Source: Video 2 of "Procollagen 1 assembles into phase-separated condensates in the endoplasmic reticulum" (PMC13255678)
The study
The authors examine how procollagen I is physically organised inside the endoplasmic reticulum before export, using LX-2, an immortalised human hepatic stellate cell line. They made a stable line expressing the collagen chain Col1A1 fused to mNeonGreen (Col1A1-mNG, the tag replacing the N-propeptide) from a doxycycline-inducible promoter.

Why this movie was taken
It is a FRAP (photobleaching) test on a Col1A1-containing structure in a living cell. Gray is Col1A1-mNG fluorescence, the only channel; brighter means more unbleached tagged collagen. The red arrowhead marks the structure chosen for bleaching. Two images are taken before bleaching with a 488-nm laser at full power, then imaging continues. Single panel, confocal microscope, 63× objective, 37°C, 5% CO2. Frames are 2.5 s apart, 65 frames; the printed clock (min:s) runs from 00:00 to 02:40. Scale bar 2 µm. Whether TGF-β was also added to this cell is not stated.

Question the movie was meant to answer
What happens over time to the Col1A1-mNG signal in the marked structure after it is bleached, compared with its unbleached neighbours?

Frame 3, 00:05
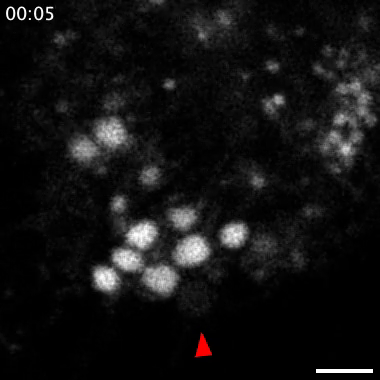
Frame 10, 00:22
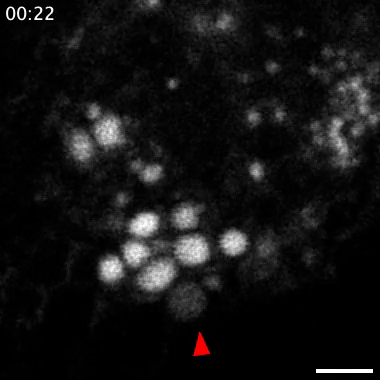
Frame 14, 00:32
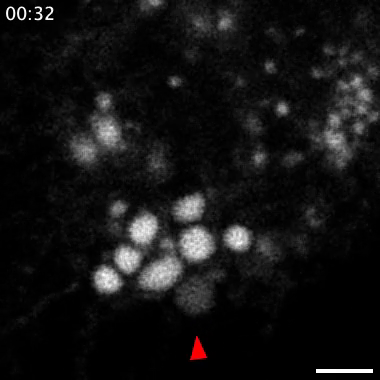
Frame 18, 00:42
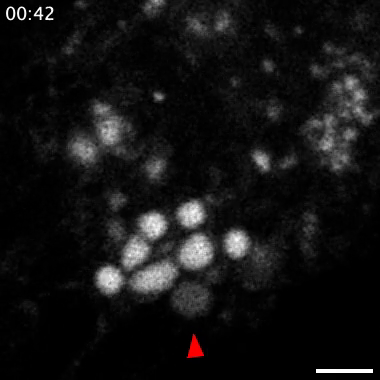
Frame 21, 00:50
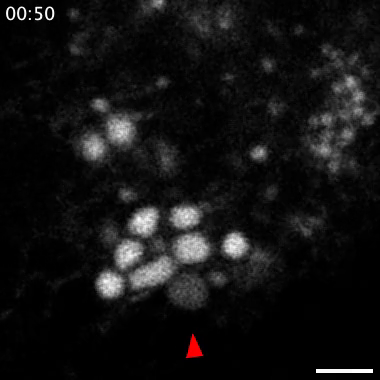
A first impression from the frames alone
Collagen signal returns evenly across the whole bleached body, fast then slow, with no rim and no gradient from touching neighbours. Seen: the disc brightens as a whole from about 8% to about 42% of its displayed pre-bleach level. The gain is fastest in the first half minute, and size and outline stay constant. No bright edge forms on the side where the elongated neighbour lies. Inference: entry is slower than mixing inside, so the contents may be fluid but separated from the supply by a membrane, a narrow neck or a small luminal pool. A solid or gel with a slow interior should recover from the rim inward. The two-speed rise suggests at least two collagen populations or an early photophysical part. Depth blur on a body 1.3 µm wide could hide a shallow rim.

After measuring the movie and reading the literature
Bleached collagen droplet refills evenly, not rim-first
In the one droplet filmed, after all its tagged collagen was bleached inside a living cell, the glow came back at the same pace in the middle as near the edge, so slow creeping of collagen inward from the rim was not what held recovery back.

Procollagen I is often pictured as a long rigid rod, so how freely it moves inside its ER bodies matters. The decisive tests (half-bleached bodies, a fixed-cell bleach, several sizes) do not exist in this material, and everything below rests on one bleached body in the only bleach movie.

That body, 1.3 µm wide, is bleached whole and watched for 2.6 minutes. The first reader saw it brighten evenly, fast then slow; the pixels agree. Re-centred in each frame, its signal falls to 8% of the displayed pre-bleach value and climbs to about 41% at constant size. Saturated pre-bleach pixels make both percentages upper limits. The centre-to-outer ratio stays at 1.08-1.12 from frame 4 to the end. Could a rim have been missed? I impressed model rims on the real frames: slow inward diffusion (0.001 µm²/s) would have pulled the early ratio to 0.85-0.91, or about 1.0 if the first fast seconds are not inflow, well off the measured 1.08. Mobility of at least about 0.003-0.005 µm²/s is needed, so mixing takes at most 9-15 s, against a slow phase near 110 s. The bound assumes an optical blur. Frame 3 leans toward the neighbour, but is too dim to judge, and a gradient in the first seconds remains possible.

The interpretation needs trimming. Even filling excludes a rim-first interior but does not prove a fluid: swapping at sites throughout a fixed scaffold, slow supply, or interface resistance all fill evenly, and whole-body FRAP cannot tell liquid from clustered binding. The plateau near 40% leaves a fixed fraction possible; fusions in another cell favour a liquid. Nothing shows a membrane or neck. A touching neighbour could still be a source, since fast mixing erases gradients.

The two-speed shape holds in this trace, with some unevenness, and Fig. 1O, averaging two experiments, shows the same early steepness. It need not mean two populations: a square-root-of-time rise fits almost as well. Dye recovery may add to the first seconds; my neighbour check could not settle that.

The paper plots the recovery, fits one phase and describes rapid exchange within condensates. Because the whole body was bleached, its 73.5 s half-time reports exchange with the outside; evenness, not analysed in the passages read, speaks to the inside. The nearest known result is the uniformly recovering LAF-1 droplet. What is left as new is that pattern, with a mobility bound, for one procollagen body in the ER: a new case of a known kind.

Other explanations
1. Slow gel or solid filled from the rim, about 5%. For: the overall curve can be fitted roughly (rms 2.8-6.8 against 2.3-2.8 for the empirical fits). Against: the predicted dip is absent and would have been detected. A thinner rim under stronger blur than assumed is the residual risk.
2. Immobile scaffold with free collagen entering fast and swapping at sites throughout, about 25%. For: models say bulk attachment/detachment recovers uniformly; plateau near 40%. Against: bodies fuse and divide in Video 1. Untested here; needs half-bleaching.
3. Reversible dark state of mNeonGreen: plausible (about 40%) for part of the first 5-10 s (about 15 of 230 units lost), <5% for the main rise. For: photoswitching distorts FRAP with GFP-type tags. Against as the whole: recovery continues for two minutes, and Fig. 1O levels similarly. My neighbour test is inconclusive: the two nearest bodies fell to 0.87 and 0.90 at the bleach, but a body 6.8 µm away also fell to 0.89 while another there rose to 1.07. No mNeonGreen-specific source found.
4. Unbleached caps above and below mixing in, about 20% as a contributor to the early phase. Not testable in one plane; it would itself need internal mobility.
5. Focus drift, overall brightening or display change: <5%. Frame mean is 18.63 in frames 3-10 and 18.62 in 56-65 and the body's radius is constant. Neighbours vary individually: of eight tracked, late/post is 0.72-0.93 in six and 1.07 and 1.26 in two, so focus changes do affect single bodies.
6. Feeding by the touching neighbour: cannot tell. No lasting side gradient, but fast mixing would erase one; the touching body falls about 11%, within the range of others.
7. Two collagen populations: not required, as a square-root-of-time law fits nearly as well.

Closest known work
Nearest: PMC11424094 (opened): theory of droplet exchange; uniform recovery of a whole bleached LAF-1 droplet taken as indicating interface resistance. Same pattern and logic; different protein, not in the ER. What is left as new: the same spatial pattern, with a mobility bound, for one procollagen I body in the ER of a living cell.
PMC13645380 (opened): dense-phase diffusion limits give a gradient; dilute-phase, interface or bulk-attachment limits give uniform recovery. Shows why uniform does not mean one mechanism.
PMC9758202 (opened): slow full-FRAP with fast partial-FRAP in coacervates means fast mixing, slow exchange; full-FRAP alone cannot establish LLPS. Contains the half-bleach missing here.
PMC8580480 (opened): fits spatial profiles after whole-droplet bleaching to get internal D. Same method, droplets with visible gradients.
PMC8486381 (opened): EGFP-COL1A1 puncta in FAM134B-depleted cells recover about 60% vs about 90% in the network, read as aggregates. Same protein; regional FRAP, no radial analysis in passages read.
PMC5102109 (opened): ER inclusions of Z-antitrypsin; small ER proteins bleach throughout and refill gradually while neighbours dim, the polymer staying immobile. Closest ER analogue of a slowly supplied compartment; different cargo.
PMC12431857 (PDIA6 ER condensates; search abstract only).

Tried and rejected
Single-exponential account: worse fit, early residuals off by up to 8 units. Surface-fed slow diffusion: predicted rim absent. First version of the injection test failed with empty bins and gave no numbers; repaired in a check. It weakened my earlier bound of 0.005-0.01 once the fast phase was allowed to be non-diffusive. A separate synthetic-noise test gave a larger error, about 0.03 for seven frames, than the real frames (0.009); a check used at least 0.02. Neighbour dark-state test: inconclusive, as a distant body also dropped and cluster tracking is imperfect, with some tracks swapping bodies. Censored pre-bleach estimate 252-253 not trusted, noise being compressed near the ceiling. Searches for mNeonGreen photoswitching found nothing specific.

